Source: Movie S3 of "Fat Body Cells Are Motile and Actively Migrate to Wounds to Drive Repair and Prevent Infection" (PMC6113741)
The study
The authors use a laser to make small wounds in the epidermis of living Drosophila pupae, about 16-18 h after puparium formation, and film fat body cells, the fly equivalent of vertebrate adipocytes. At this stage these are giant, polyploid, separate cells lying in the hemolymph of the body cavity.

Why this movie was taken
To look at the actin cytoskeleton in fat body cells with and without a wound. Lpp-Gal4 drives UAS-GMA (GFP fused to the actin-binding domain of moesin) in fat body cells. Only GMA is shown, in the ImageJ Fire colour table (dark blue/purple low, orange to yellow/white high). Left panel: projection of a confocal Z stack; right panel: single plane of the same field. There are two clips: first an unwounded pupa (labelled "Unwounded"), then a wounded one, with the wound marked by a dotted circle. The clock, top right, is hours:minutes:seconds; it probably restarts for the second clip, but this is not stated. The frame interval is not stated. Scale bar 20 µm.

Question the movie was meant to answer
How are actin signal, cell shape and cell position distributed over time in fat body cells, and do they differ between unwounded and wounded pupae?

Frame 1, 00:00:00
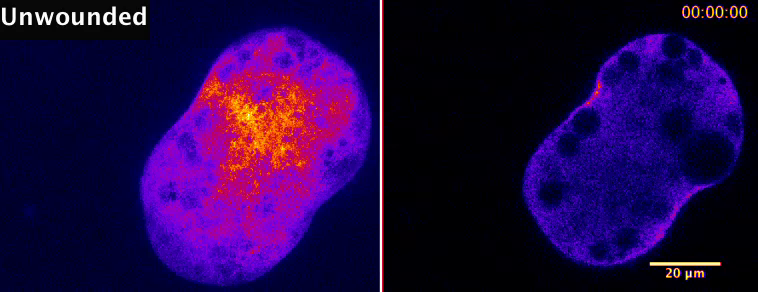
A single fat body cell, roughly 70 µm long, floats in the hemolymph of an unwounded pupa, with no neighbour in view to grip or push against. Its cytoplasm is packed with round inclusions that exclude GMA, probably mostly lipid droplets, though the largest could be another compartment such as the nucleus. GMA binds F-actin, but its unbound pool also fills the cytoplasm, so local enrichment matters more than the diffuse signal. In other cells, myosin pulling on cortical actin generates tension that can indent the surface and drive cytoplasm or cortex along the cell. The experiment asks whether these cells organise actin this way, and whether a wound changes where it acts.

At this moment the cortex is already polarised. The cell has two lobes joined at a shallow waist; in the single plane, GMA is concentrated at the cortex of one indentation and more weakly along the opposite one, while most of the remaining edge is dim. The projection shows a patchy actin meshwork spreading across the cell between these sides, probably on its upper or lower surface. Together they suggest a broad cortical band constricting the cell. Division is unlikely in a polyploid fat cell, but contraction, its direction and any movement remain untested by one frame.

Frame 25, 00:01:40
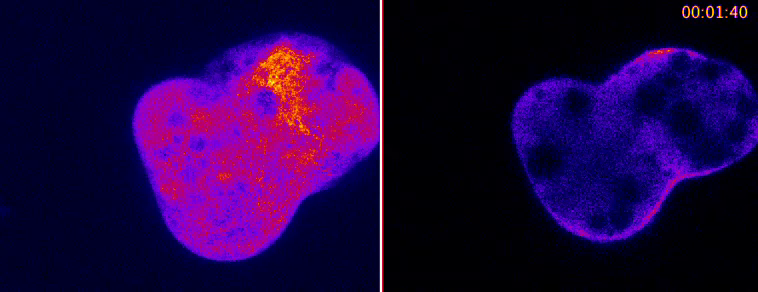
The unwounded cell is remodelling its actin cortex and changing shape within 100 seconds, so this activity needs no wound. By 20 seconds the GMA-rich indentation has sharpened, as expected if actomyosin is contracting there. By 1:40 the indentation is deeper but its GMA enrichment is gone, and a bright patch now sits on the rounded outer cortex of the upper lobe. In the projection, the meshwork has condensed and shifted the same way, from mid-cell toward that end. This refines the earlier idea of a constricting band: it is not fixed at the waist.

On the opposite side, GMA still lines a sharpening indentation and has spread around the lower lobe's end, so cortical actin is not all heading one way. The lower lobe bulges into a new shoulder, probably because contraction elsewhere displaces cytoplasm into weaker cortex. Cortical flow or local actin turnover could both shift the patch, and some rolling of the cell may contribute. Directed travel is not evident.

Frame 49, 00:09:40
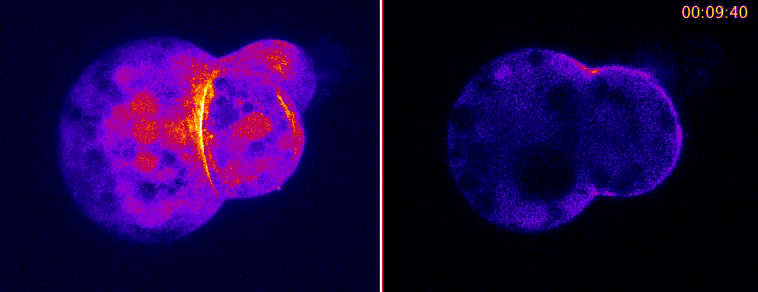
The unwounded cell builds a much stronger pulse of cortical actin, then narrows it into a sharp band at the waist, so vigorous contractile organisation does not require a wound. By 4:20 GMA lines both sides of a new indentation and the smaller lobe's end; by 5:40 it peaks on that end, while the lower shoulder flattens and a GMA-poor bulge swells on the opposite flank. This supports the idea that contracting cortex displaces cytoplasm toward weaker regions.

By 7:00 the end patch is fading and GMA marks both indentations in the single plane, joined by a line across the projection: probably part of a constricting ring. The band persists to 9:40 without dividing the cell, nearly fixed relative to it.

Meanwhile the whole cell shifts roughly 15-20 µm with its large, actin-poor lobe leading. Rearward cortical flow could propel it, but hemolymph flow or pupal movement could also contribute.

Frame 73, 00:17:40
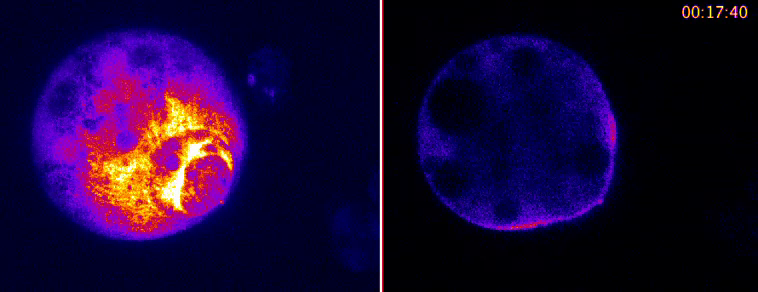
The unwounded cell draws its smaller lobe into the larger one and rounds up, and a surge of cortical actin follows. By 11:00 GMA lines both flanks of the shrinking lobe; soon after it spreads broadly from the waist onto the large lobe, peaking near 14:00. The single plane shows only thin edge patches, so most of this actin probably lies on the upper surface, since light scatter hides the lower half of these lipid-rich cells (PMC12148041). By 16:40 the meshwork has weakened and withdrawn toward the former lobe, whose actin arcs tighten as it shrinks; by 17:40 it is starting to spread again. The waist ring thus ends by resorption, not division.

The cell makes its fastest move before the surge peaks: about 12 µm between 9:40 and 11:20, or 7 µm per minute, with the large lobe leading and the shrinking, GMA-lined lobe behind. A faint nearby body, possibly a hemocyte, drifts the same way only about half as far, then drifts a further 13 µm or so by 15:00 while the cell advances about 3 µm. Hemolymph flow or pupal movement therefore cannot explain all of the displacement, and retraction of the small lobe may propel the cell. A large inclusion and the former lobe both shift clockwise, suggesting rolling, perhaps with cytoplasmic flow.

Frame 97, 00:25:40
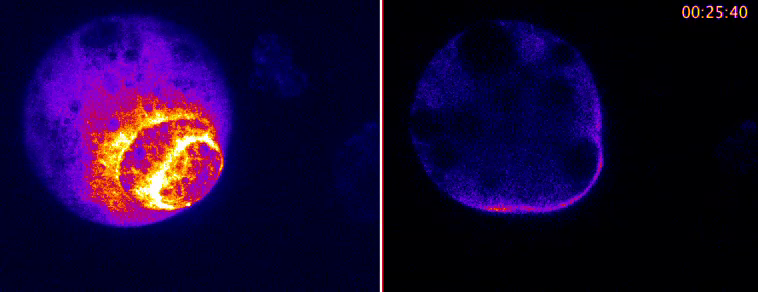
The unwounded cell runs another round of contraction, now on its large lobe, and squeezes the resorbed small lobe back out. From before 18:20 to 21:40 GMA spreads from the waist along the large lobe's flanks while the small lobe re-inflates with a GMA-poor edge, as expected if tightening cortex pushes cytoplasm into it. By 23:00 GMA caps the large lobe's far end and the single-plane profile is elongated. Within 80 seconds that cap leaves the edge and condenses into a surface ring, and the large lobe rounds again. The ring then shifts back toward the small lobe and breaks up beside the waist by 25:20, as actin arcs again tighten around the shrinking small lobe. Resorption was therefore temporary: contraction alternates between the two ends, probably shuttling cytoplasm between them.

Actin travels toward the large end and then returns, so cortical flow, local turnover or some rolling could carry it. The cell's centre moves back and forth with it: about 9 µm toward the large end while GMA is concentrated near the waist, then about 6 µm back after the far cap forms, leaving a net shift of only a few micrometres. In both halves it moves away from the GMA-rich side. The largest inclusion shifts clockwise while the small lobe keeps its place, favouring internal flow over rigid rolling.

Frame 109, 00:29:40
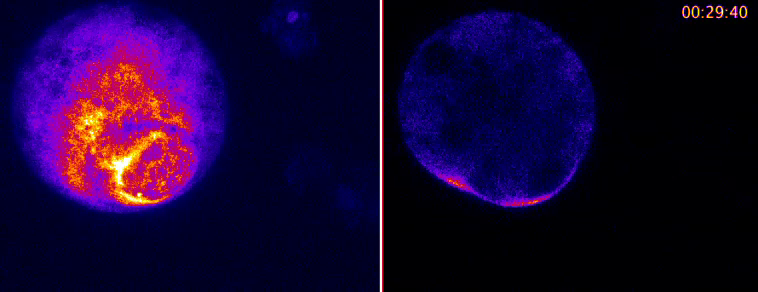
The unwounded cell dismantles one set of cortical actin arcs and builds another, launching a further wave from the same end. By 27:00 the inner arc over the small lobe has broken into two dense patches, so the tightening seen at 25:40 did not run to completion. From 28:20 the outer waist arc breaks up too, and its GMA-rich meshwork spreads toward the far end of the large lobe, past mid-cell by 29:40. Meanwhile the two patches rejoin as a new arc between the lobes. In the single plane, actin leaves one flank of the small lobe and concentrates on the opposite flattened flank and at the lobe's tip.

Earlier rises began near 3:00, 11:00, 17:00 and 22:20, so the pulses come at uneven intervals of roughly 5-8 minutes, probably through local cycles of assembly and contraction, although cortical flow could carry some of the actin. This is close to the average of two waves in 20 minutes reported for other unwounded fat body cells, whose waves are described as stochastic (PMC12148041). The largest inclusion leaves the plane by 29:00, so the cell may be turning or its contents circulating. From about 28:00 the cell also shifts some 5-7 µm away from its GMA-rich end, and nearby bodies do not share that movement.

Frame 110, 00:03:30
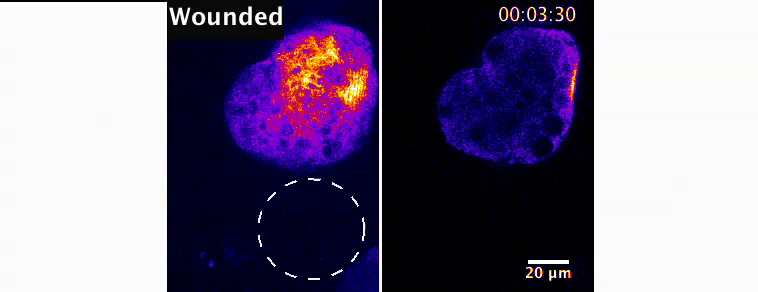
The comparison now moves to a different fat body cell, in a wounded pupa, so nothing here continues the earlier cell's cycle. The clock has restarted, but whether it counts from wounding is not stated. This cell is also bilobed, at about 80 µm slightly longer than the first, and its nearest edge lies within about 10 µm of a wound roughly 50 µm across.

Its cortical actin is already polarised. GMA forms a dense surface meshwork over the lobe farther from the wound and a strong patch on that lobe's outer flank, where the single plane shows a flattened edge. The wound-facing cortex is GMA-poor, and the cleft between the lobes is only weakly marked, so this indentation may be left from an earlier contraction.

If actin here contracts or flows rearward, it could push the cell toward the wound. But the unwounded cell was equally asymmetric at moments, so only the direction and persistence of the next waves can reveal a wound effect.

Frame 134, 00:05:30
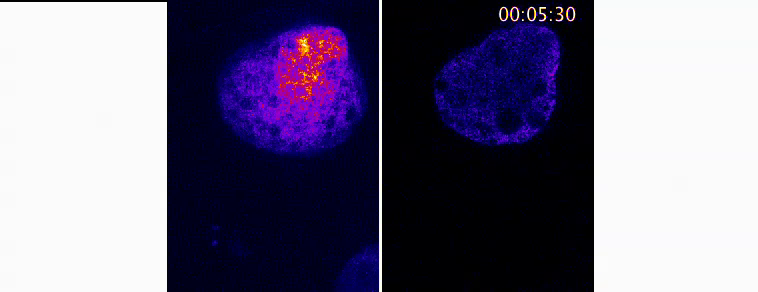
The cell near the wound dismantles its strongest actin patch within two minutes and gathers its remaining enrichment in the lobe farther from the wound, so its cortex turns over as quickly as the unwounded cell's. GMA is lost from the outer flank, which now bends inward with only a weak edge signal. The surface meshwork retracts from mid-cell and thins into scattered clusters, densest near the far lobe's end. Local disassembly combined with rearward cortical flow would explain this, but the whole cell is dimmer, so a shift in depth may exaggerate the loss.

The far lobe narrows while the GMA-poor body stays broad and rounded and the old cleft opens out, probably as contraction pushes cytoplasm toward the wound side. Yet the wound-facing edge lies roughly 5-10 µm farther back. Small bodies nearby shift the same way, so drift of the hemolymph or pupa probably contributes. Actin polarity away from the wound persists, but no approach is visible yet.

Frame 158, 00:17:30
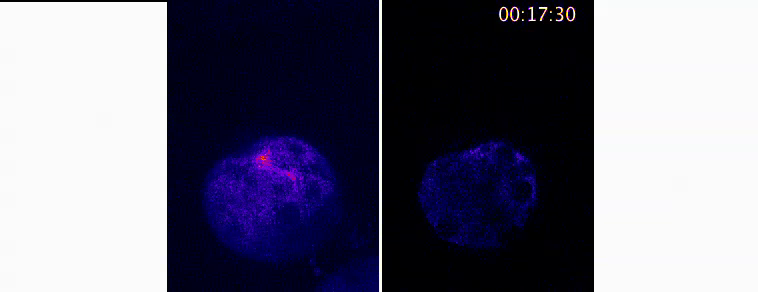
The cell near the wound assembles a powerful cortical actin wave, gathers it at its rear, and then travels roughly 50 µm toward the wound, far enough to reach the site. From 7:30 to 9:30 new GMA patches spread forward as the cell elongates sideways. By 11:30 arcs surround a GMA-poor patch near the rear, though their fine striping may partly be the steps of the Z stack. By 13:30 the enrichment covers the rear half and peaks on a pointed rear tip, while the wound-facing cortex stays weak. It then shrinks to a focus at the base of a small rear bulge, leaving a faint arc by 17:30 as the cell rounds up.

Most displacement accompanies and follows that rear peak: about 40 µm from 12:30 to 17:30, or 8 µm per minute. The neighbouring fat cell moves only a few micrometres that way and small bodies mostly drift sideways, so bulk drift explains little. In other fat body cells, waves peak in the rear half and the cell moves the opposite way (PMC12148041), which this fits. Rearward contraction or cortical flow pushing against hemolymph is a likely motor. Movement continues as the visible actin fades, but the whole cell dims two- to threefold while the neighbour does not, so it may be sinking and part of that fading may be optical.

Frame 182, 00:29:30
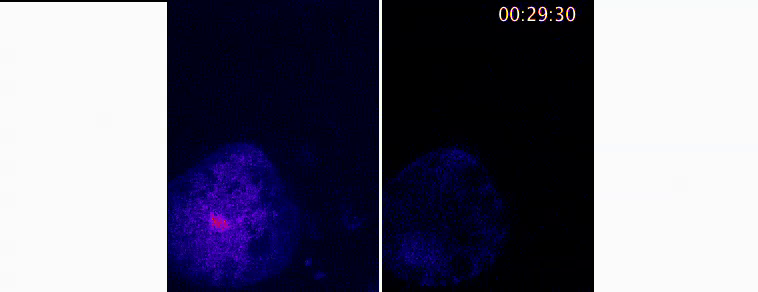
The cell near the wound slides sideways and then comes nearly to rest, while its rear actin polarity gives way to a diffuse meshwork with brief central pulses. The rear arc is gone by 19:30, yet the cell shifts roughly another 15-20 µm before stopping by about 23:30, where the field edge begins to cut it off. Small bodies nearby hardly move, so drift alone is an unlikely cause. The slide takes its centre from about 30 to about 40 µm from the middle of the site outlined at 3:30, so the cell overlaps that site only partly and does not settle squarely on it, unless the epidermis has moved or the cell lies at another depth.

While nearly stationary, the cell forms a compact GMA focus at 25:30, loses it by 27:30 and rebuilds a larger one close by at 29:30, now with a shift of some 7 µm. The single plane shows no matching peak, placing the focus probably on the upper surface. Meanwhile one flank indents and the adjoining end tapers, so the cell still deforms. Its profile is also larger than at 17:30, perhaps from flattening. Loss of rearward polarity could explain the halt, although the cell is now so dim that weak cortical actin could be missed; adhesion at the wound could too, but no contact is resolved.

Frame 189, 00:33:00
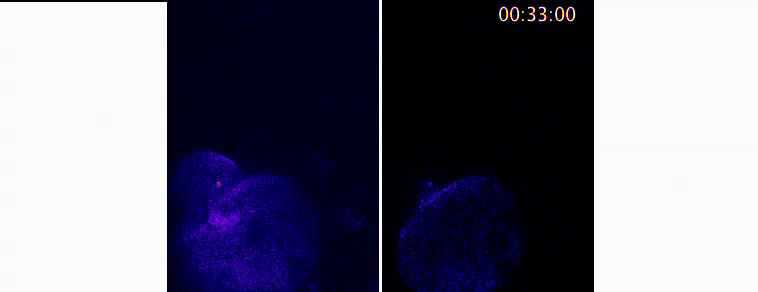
The cell near the wound turns its central actin pulse into a contractile band at one flank, and a new lobe appears beyond it. By 30:30 the focus lengthens toward the flank. By 31:00 GMA peaks along this band, and the single plane shows an indentation lined with GMA where it meets the edge. This ties the surface pulse to deformation.

From 31:00 a rounded, GMA-poor lobe emerges beyond the band in the projection, and by 32:00 the indented edge has flattened. The lobe is largely missing from the single plane, so it lies mainly at another depth. It is probably cytoplasm squeezed into weak cortex, although a neighbouring cell sliding into view cannot be excluded. Enrichment then fades to a patch at the lobe's base and a persistent bright spot, perhaps a dense actin cluster.

The main body shifts about 10 µm away from the band. A small body farther off stays put while those at the cell's leading side move along with it, arguing against bulk drift. The halt was therefore temporary, and renewed motion again runs away from asymmetric actin. It takes the cell partly back toward the site outlined at 3:30, but one short step cannot show that the wound directs it.

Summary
Fat body cells run a pulsatile actin cortex that repeatedly reshapes them as they float in the hemolymph. GMA-rich cortex indents or flattens while GMA-poor cortex bulges, as expected if actomyosin contraction displaces cytoplasm; myosin and flow were not imaged here. In another movie of this study, fat body cells expressing dominant-negative myosin II stay almost static while controls reshape and move.

In the unwounded pupa, the cortex was polarised at 00:00:00 and remodelled within 100 seconds. A band held the waist from 7:00 to 9:40. The cell travelled about 30 µm in one direction in the first 12 minutes, fastest at 9:40-11:20 (about 7 µm per minute) with its GMA-lined small lobe behind; drift explains only part. Actin then surged, peaking near 14:00, and the small lobe was drawn in (11:00-17:40), squeezed out again (18:20-23:00) and shrunk once more by 25:40. A new wave was spreading by 29:40. After 12:00 the cell mostly shuttled back and forth, with a net shift of about 12 µm.

In the wounded pupa, actin already favoured the side away from the wound at 3:30. A wave gathered at the rear (7:30-13:30) and the cell travelled about 50 µm toward the wound by 17:30, at about 8 µm per minute from 12:30. It then slid sideways off the centre of the outlined site, stopped by about 23:30 with diffuse actin and central pulses, formed a flank band and shifted again from 31:00.

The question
Partly. Cortical actin is patchy, dynamic and linked to shape change in both cells (00:00:00-9:40 unwounded; 30:30-32:00 wounded), so a wound is not needed to start it. Nor does a wound-free cell lack rear actin or fast travel: both cells made their quickest moves with GMA on the trailing side, at similar speeds. Other unwounded fat body cells also swim, by random walk, with actin waves peaking at the rear (PMC12148041). The visible difference is in direction and persistence: the wounded-pupa cell made one long run to the wound, whereas the unwounded cell's later waves alternated between its ends and cancelled out. One cell per condition, unequal brightness, an uncertain clock zero and unresolved wound contact prevent a firm conclusion, and GMA itself alters the migration speed of these cells (PMC12148041). The movie does not show that rear actin drives travel or that the wound orients it.

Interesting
1. Actin rises began near 3:00, 11:00, 17:00, 22:20 and 28:20 in the unwounded cell, at uneven intervals of 5-8 minutes. Two waves per 20 minutes, described as stochastic and Rho1-dependent, are reported for other fat body cells (PMC12148041). A recovery time after each pulse, rather than a clock, could set this spacing. Confidence is low from one cell. Long films of many cells with Rho and myosin reporters could compare interval statistics with both models.

2. The unwounded cell forms ring-like bands, then resorbs and re-extrudes a lobe without dividing. Belt-like squeezing, and bulges retracted by later waves, are known in these cells (PMC12148041); whether a polyploid cell reuses cytokinesis-type machinery for this is a guess. Imaging anillin and septins, depleting them in fat body, and tracking inclusions in 3D would test it.

3. The wounded-pupa cell keeps moving after its visible actin fades (17:30-19:30). At this scale viscous drag should stop coasting almost at once, so continued motion implies unseen cortical flow, adhesion or hemolymph flow. The whole cell also dims two- to threefold beforehand while its neighbour does not, so actin may simply be hidden by depth. Confidence is moderate that motion continues, low for the cause. Faster full-depth imaging, photoconverted cortical actin and injected tracer beads would separate these.

